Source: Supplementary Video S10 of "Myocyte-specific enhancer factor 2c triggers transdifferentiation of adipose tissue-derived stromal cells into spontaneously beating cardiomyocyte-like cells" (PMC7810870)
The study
The authors isolate the stromal vascular fraction (SVF), a mixed cell population, from the inguinal subcutaneous fat of adult C57BL/6J mice. They grow it as a primary culture on uncoated plastic in a minimal medium with no added inducing factors, and ask what cell types arise over four weeks and which transcription factors are involved.

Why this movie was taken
It is a live recording linked to a figure in which day 28 cultures are examined by phase contrast and by immunofluorescence for cardiac troponin T (a heart muscle protein) and the transcription factor Mef2c. The movie itself is a single phase-contrast panel in greyscale, with no fluorescent marker. No virus or drug treatment is described for these cells. The frame interval and scale are not stated, and there is no clock or scale bar in the frames.

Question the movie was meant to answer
Do any cells in this field move or change shape, and if so, which ones, where, and with what timing?

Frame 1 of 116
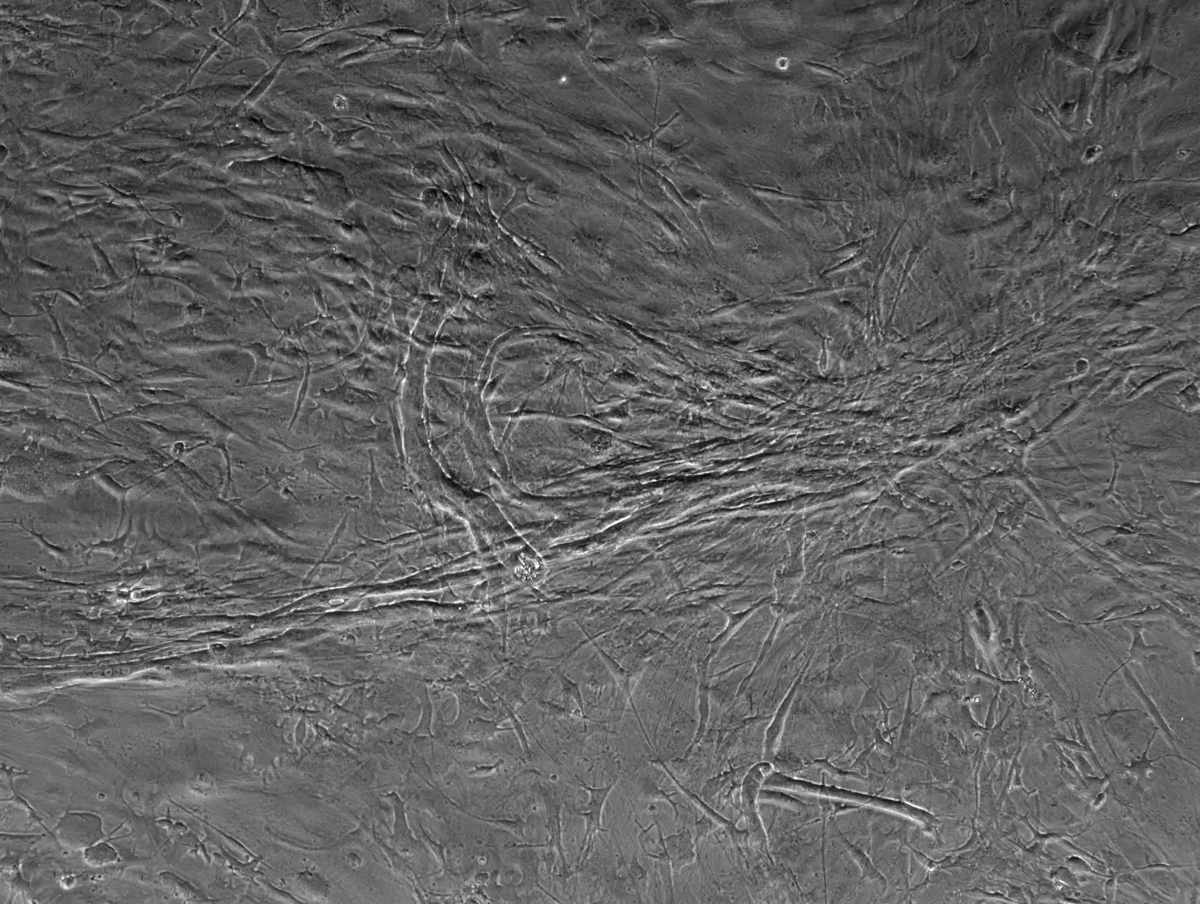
The stromal vascular fraction of fat is a mixed population of fibroblast-like stromal cells, adipocyte progenitors, vascular and perivascular cells and immune cells, and after about four weeks without added inducers it has built a dense, layered culture. Flat, spread cells, probably stromal, form the background, with thin spindle-shaped and branched cells lying over them. Elongated cells have aligned into a long cord across the field, and thick, smooth-edged, tube-like structures curve down to join it. A similar stout, branched element lies apart below the cord. These thick forms resemble myotubes or chains of muscle-like cells, but phase contrast shows only optical thickness and edges, so their identity is a guess. Few cells hold the clusters of refractile droplets expected of mature adipocytes.

If some cells have become muscle-like, a rise in calcium would act through troponin to let myosin pull on actin, shortening the cell and then releasing it. Coupled cells would twitch together, and passive neighbours would be tugged along. Cardiac troponin T alone would not settle the type, because immature skeletal muscle also makes it. The movie therefore tests for rhythmic, local shortening as opposed to slow crawling. This single frame gives a resting layout only; no contraction can yet be judged.

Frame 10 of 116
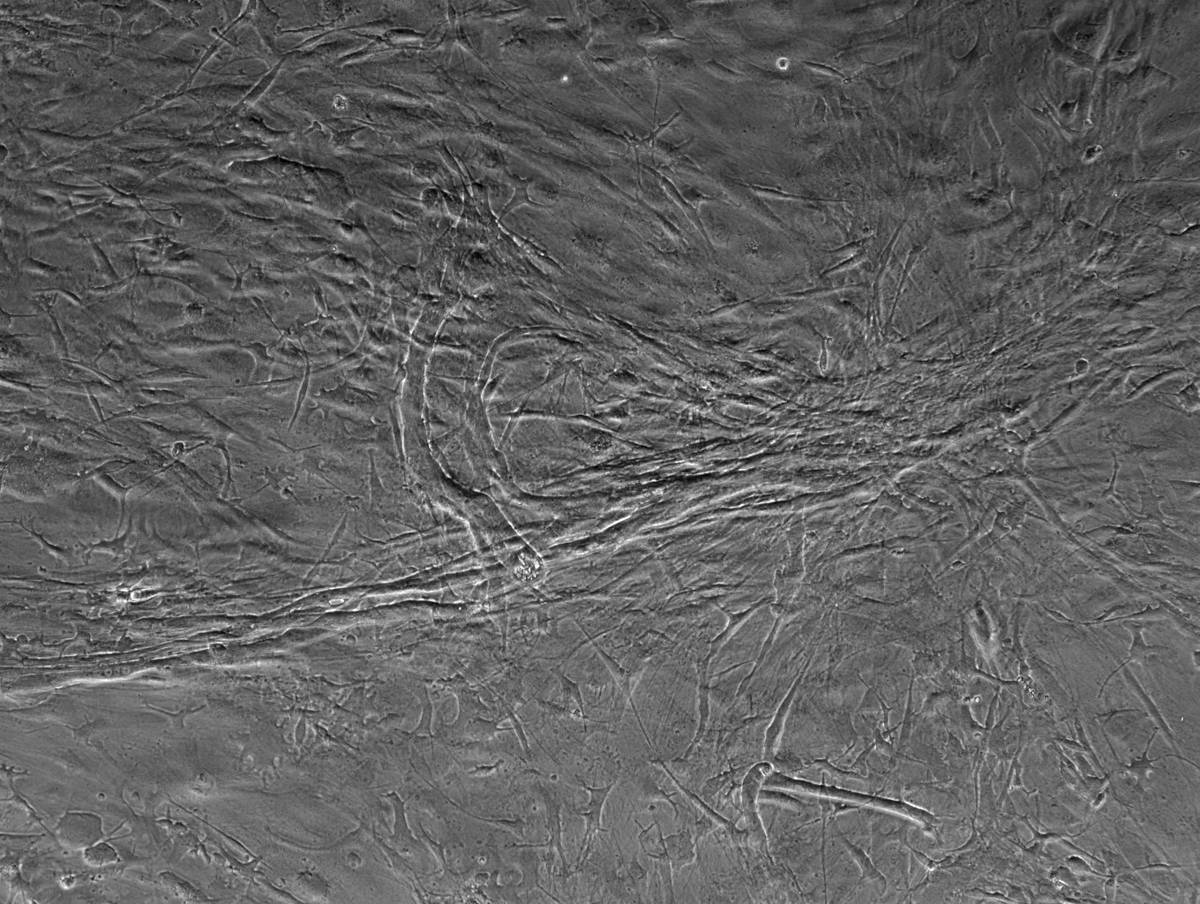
One small site in the culture is already active, while the thick curved tubes rest. A slender, kinked-edged element just below the cord, lying between the cord and the stout, branched element, is drawn slightly toward the cord in frames 5 and 6 and slips back from frame 7. The nearest cord strands shift faintly the other way, toward it. Opposed movement of this kind suggests brief shortening between the two, which would fit a small muscle-like cell activated by a calcium rise, although one event could also be a passive tug.

The curved tubes keep their arc and width, and the granular body at their junction with the cord and the stout, branched element stay in place. A muscle-like tube between contractions would look like this, with troponin–tropomyosin keeping myosin off actin, but so would a cell with no contractile apparatus. The spindle-shaped stromal cells also hold their positions, probably because the recording is too short for crawling to show or because the crowded layer holds them.

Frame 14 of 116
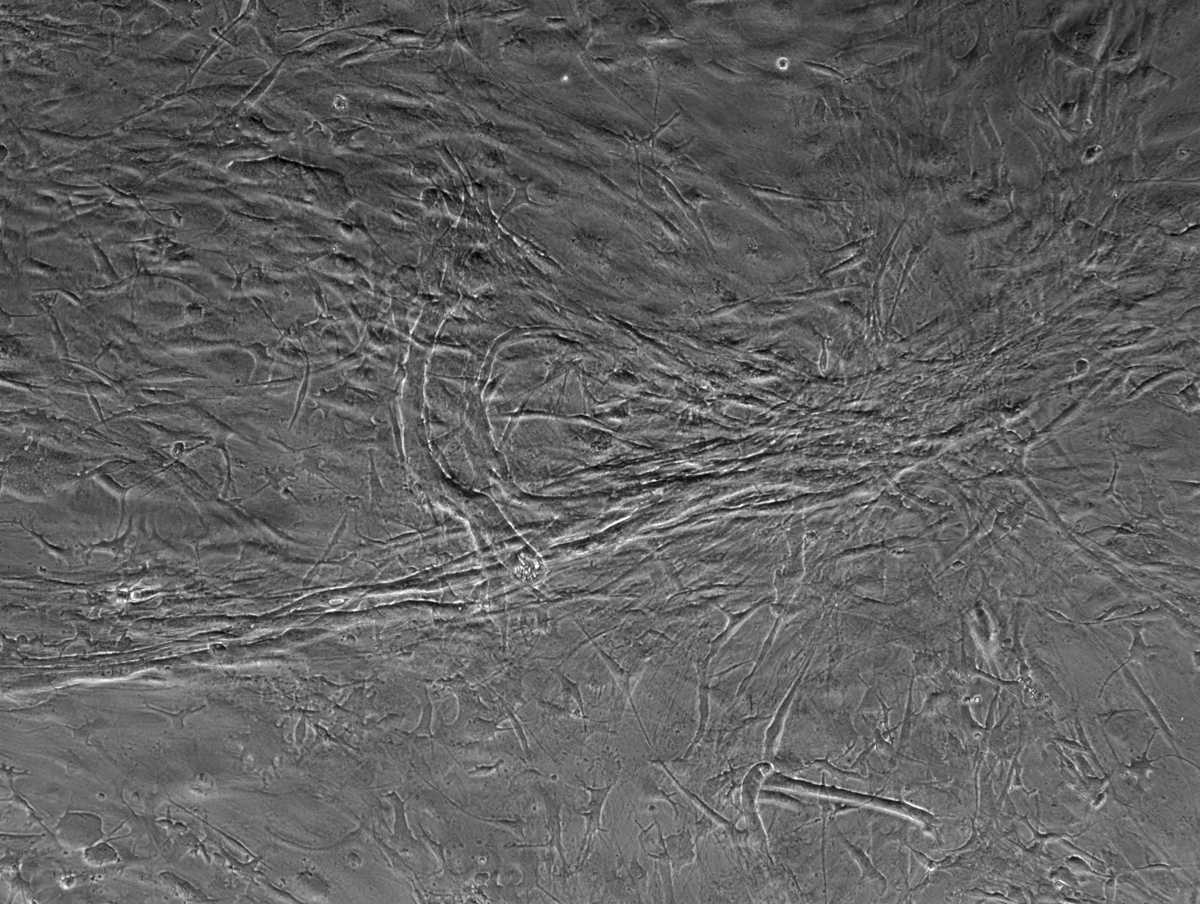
The slender element below the cord is activated again. In frame 12 it is pulled toward the cord by about the same small distance as before, is mostly back in frame 13 and is at rest in frame 14. The cord strands just above it again move toward it, so tissue on both sides converges. A repeat of the same reversible pull favours a contracting cell there, with calcium rising and then being cleared, over a chance disturbance.

The large curved tubes remain at rest: their paired edges keep their spacing and arc, the granular body stays put, and the slender cells bridging the inside of the bend are neither stretched nor slackened. If the tubes can contract, they are not driven by the smaller element, which implies no tight electrical coupling between the two places. With no known frame interval, the two pulls cannot be turned into a rate, and muscle identity remains open.

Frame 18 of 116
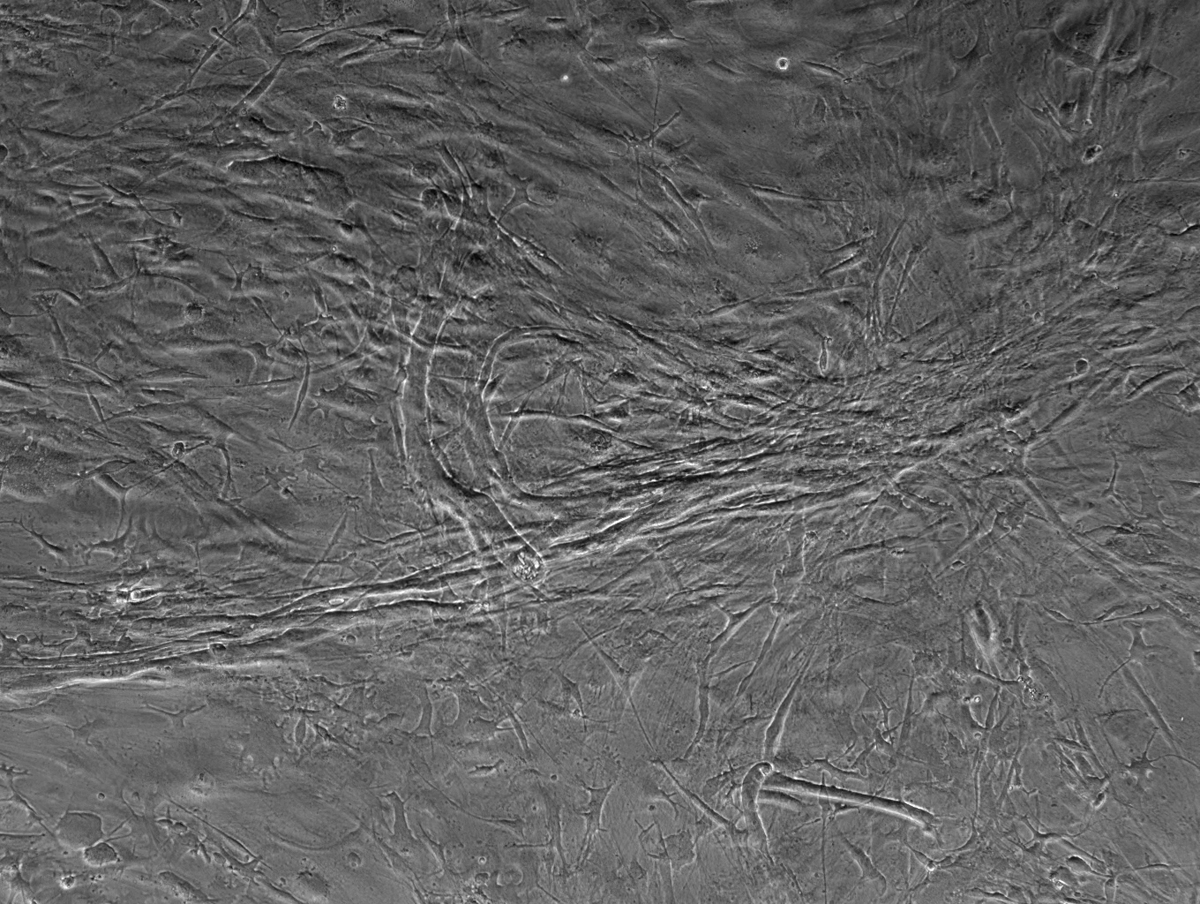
The outer curved tube is activated at the end of this interval, after resting through frame 17. In frame 18 both of its walls swing toward the inside of the bend, the inner wall slightly more than the outer, while its upper end and its end at the cord are drawn toward the middle of the arc. A curved fibre that shortens between its attachments would move in this way, so the likeliest cause is a calcium rise that lets myosin pull on actin in this tube. Refocusing or stage drift would move the whole field, which stays still.

The neighbours are tugged in proportion to their closeness: the granular body and the crossing stretch of cord are pulled toward the bend, and the inner curved element follows weakly. The stout, branched element and the distant cord do not move. The slender element below the cord also pulls in frames 17 and 18, having started one frame earlier. The tube's relaxation has not yet been seen.

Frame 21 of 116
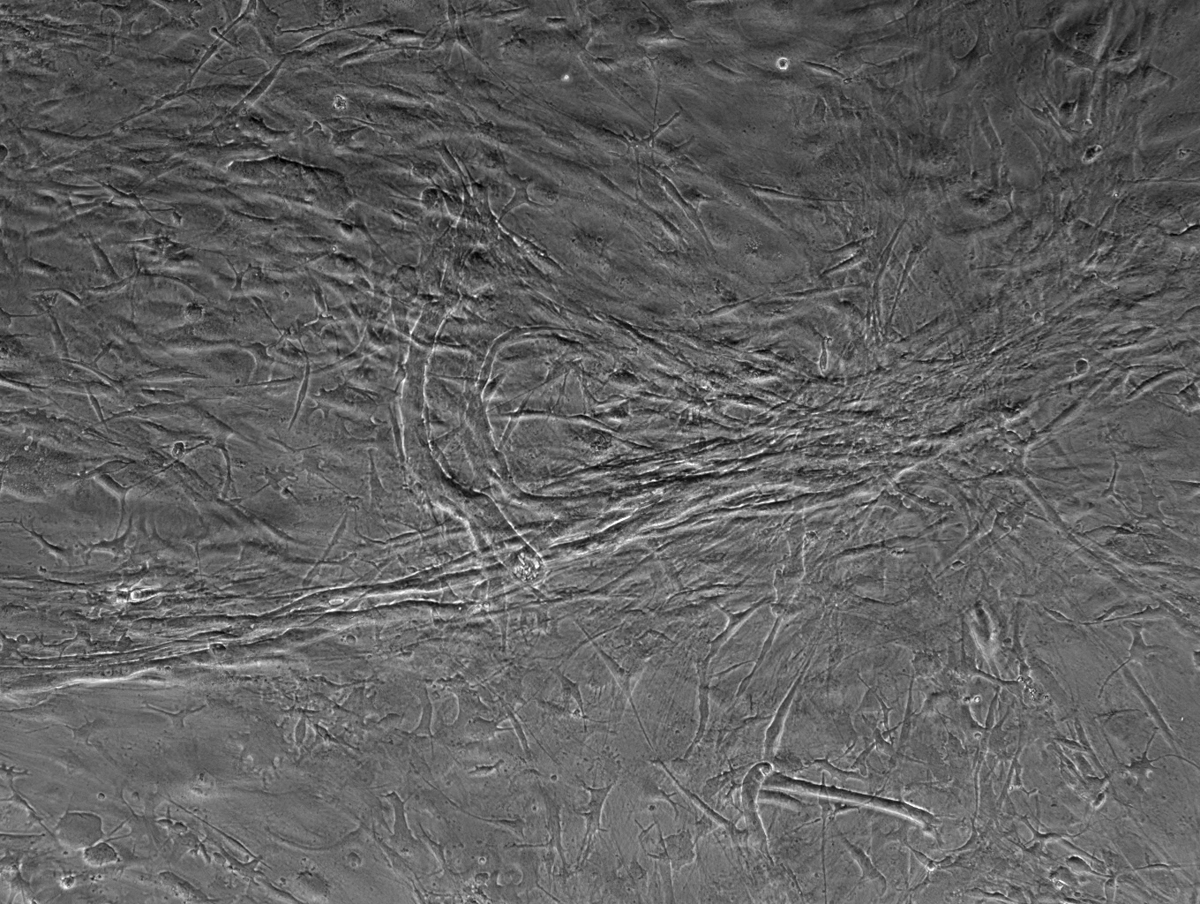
The outer curved tube reaches its full pull in frame 19 and then relaxes. Its inner wall is displaced most in that frame, by nearly a tenth of the tube's width, keeps about 30% of that in frame 20 and is almost back in frame 21. The upper end, the granular body and the inner curved element are released along with it, which fits passive tissue that had been dragged.

A fast pull followed by a graded return strengthens the case for a twitch. If the tube is muscle-like, calcium would be pumped back into stores, troponin–tropomyosin would block myosin again, and stretched matrix and attachments would draw the cell back to length. Stromal crawling would not reverse so soon.

The slender element below the cord also recovers, reaching rest by frame 20, before the tube does. One event in the tube gives no rhythm, and the stout, branched element stays still.

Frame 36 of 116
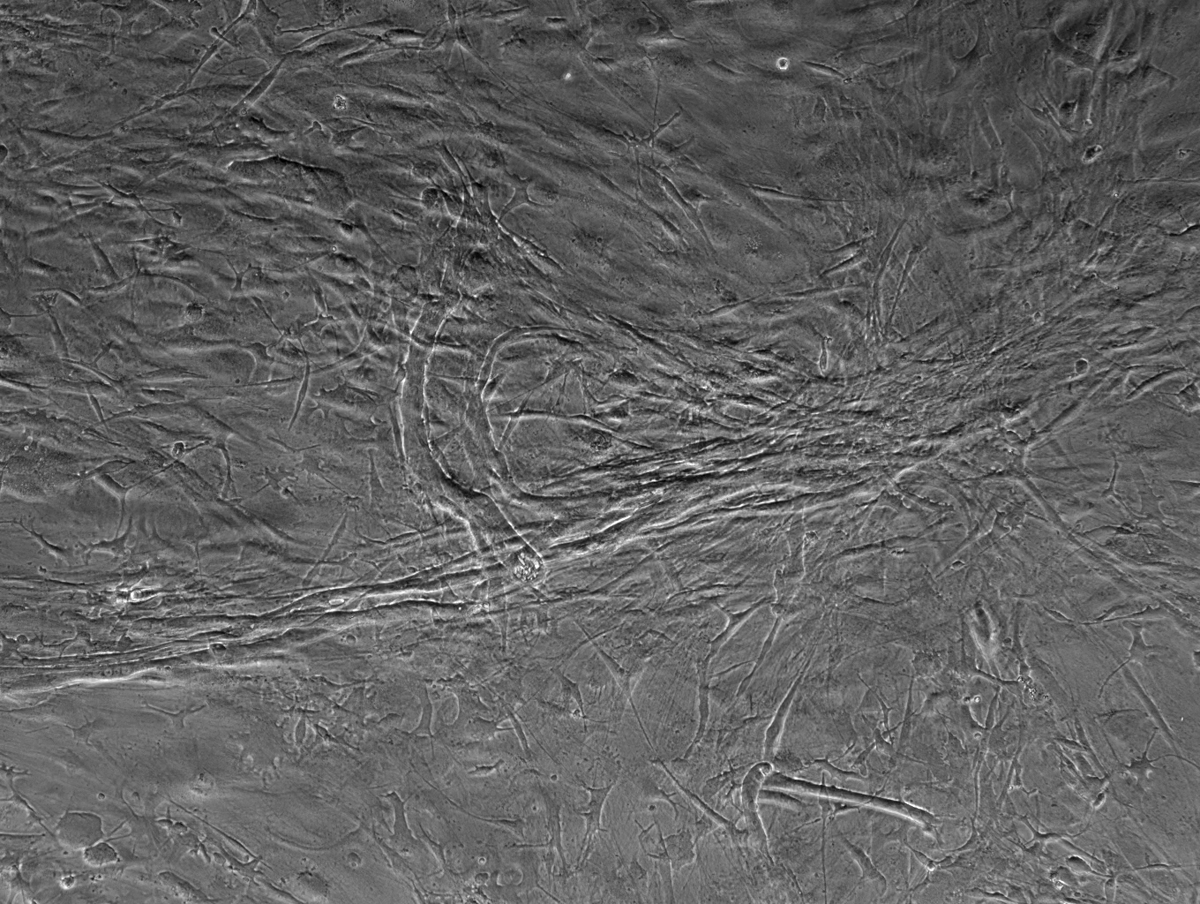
The outer curved tube rests throughout frames 21 to 36, with no second twitch, while the slender element below the cord keeps firing. That element is pulled toward the cord in frames 23 and 24, again in frame 26 and again in frame 32, each time with the nearest cord strands drawn toward it and each time slipping back. With its earlier pulls at frames 5, 12 and 17, it starts a new one about every three to seven frames.

The culture therefore holds two active sites with different pacing. The small element fires six times while the tube fires once, so the tube does not follow its neighbour beat for beat. If both are muscle-like, each probably reaches threshold through its own membrane or calcium-store cycle, without effective gap-junction coupling. The tube's walls have returned to their earlier arc, so its first pull left no lasting shape change, which suits elastic recoil better than remodelling.

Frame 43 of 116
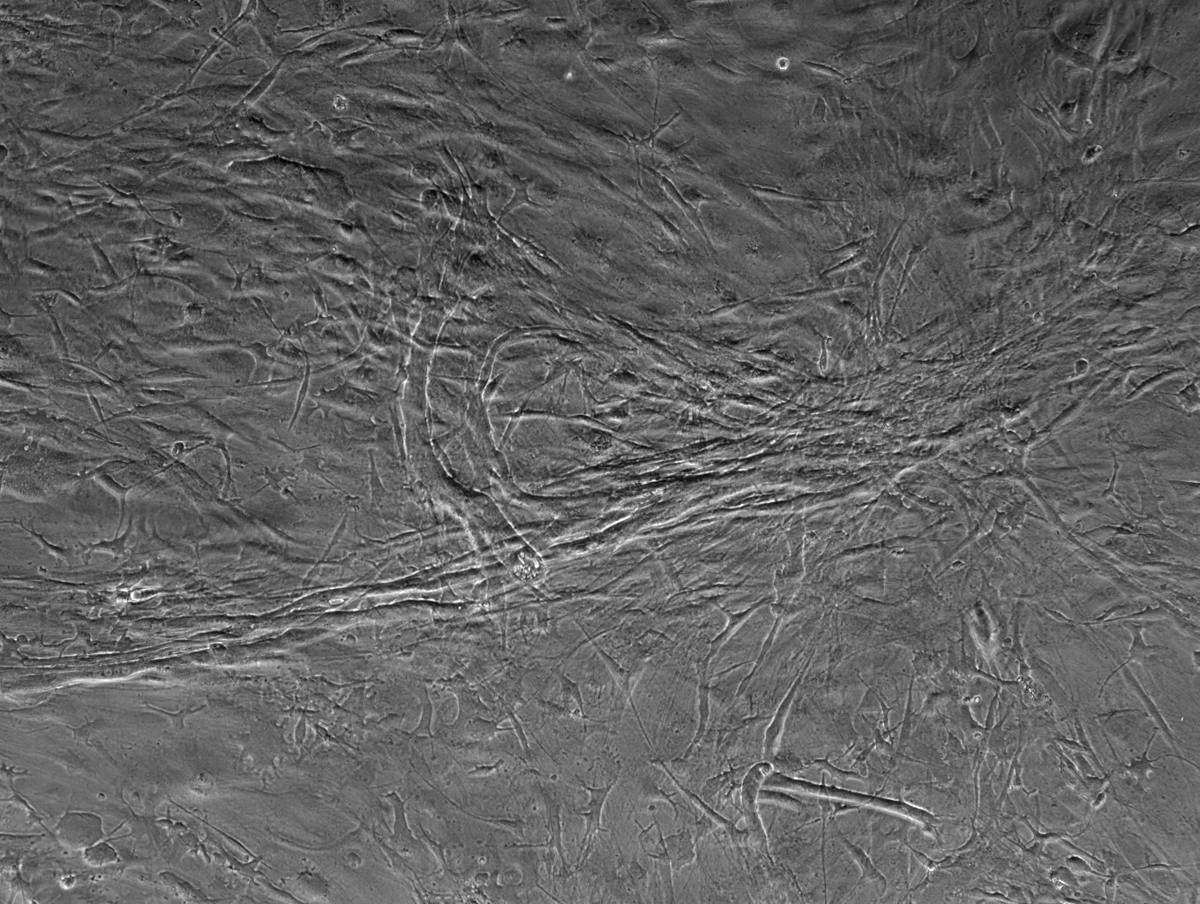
The outer curved tube is activated a second time at the end of this interval, after resting through frame 42. In frame 43 both walls swing toward the inside of the bend, the inner wall by nearly a tenth of the tube's width and the outer wall rather less, so the tube widens slightly as its ends draw together. Shortening with thickening at nearly constant volume is what a contracting fibre should show. The granular body and the crossing cord are again pulled toward the bend and the inner curved element is weakly dragged.

The slender element below the cord pulled on its own in frame 39 and is back at rest in frame 43, so the tube's contraction neither follows it at once nor drags it. The two tube onsets lie 25 frames apart, with no twitch between them. Two events do not make a rhythm, and skeletal or cardiac identity stays open.

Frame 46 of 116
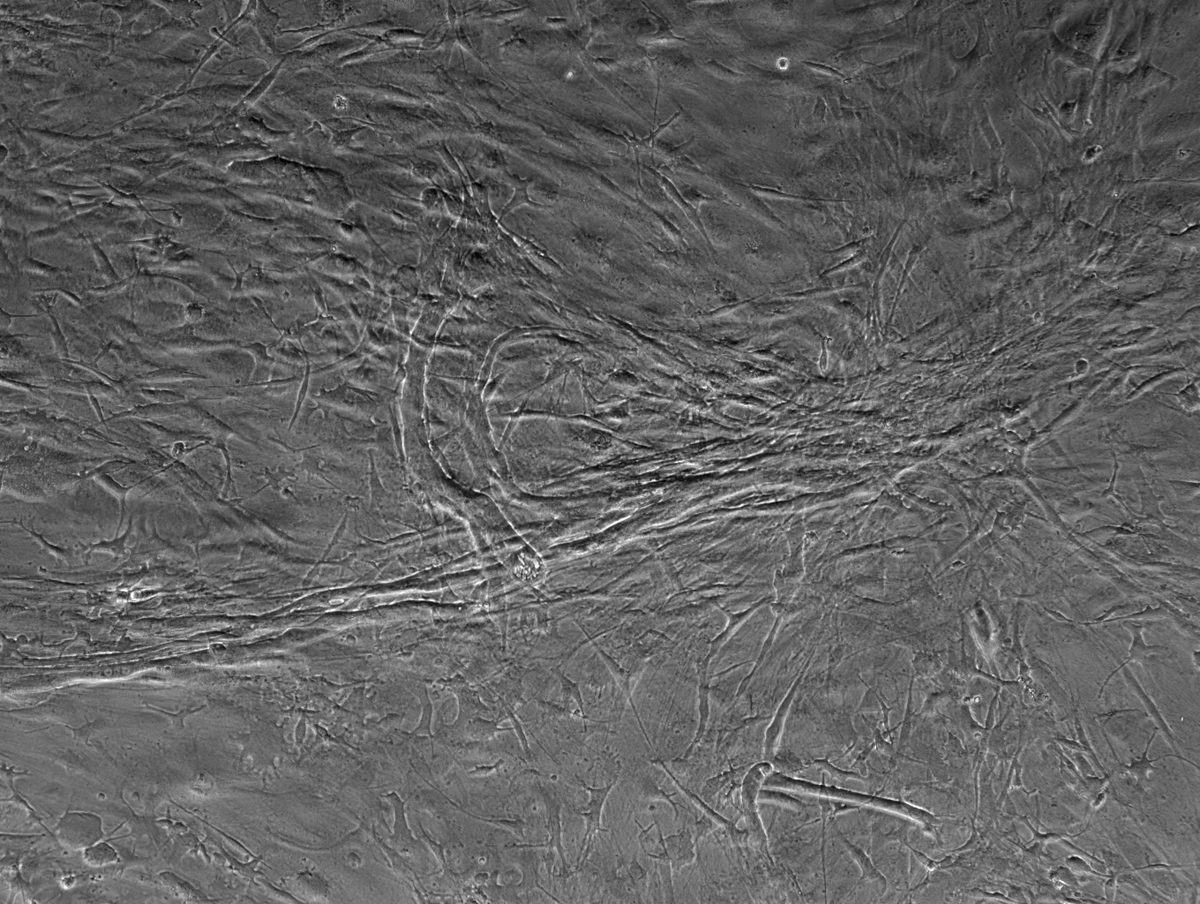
The outer curved tube relaxes from its second contraction. Its walls keep about three quarters of their displacement in frame 44 and about a sixth in frame 45, and are nearly at rest in frame 46. The return is graded, with the force already falling after the first frame, which fits calcium being returned to stores while stretched attachments pull the cell back. Both walls, and the tissue between them, move and recover together, with the inner wall travelling furthest, so the whole width of the tube appears to be one active unit.

The granular body and the inner curved element are let back in step with the tube, as passive neighbours would be. In frame 45, while the tube is nearly relaxed, the slender element below the cord makes its own pull. That mismatch in timing again points to two separately paced cells. The stout, branched element stays still, and movement alone cannot separate cardiac from skeletal identity.

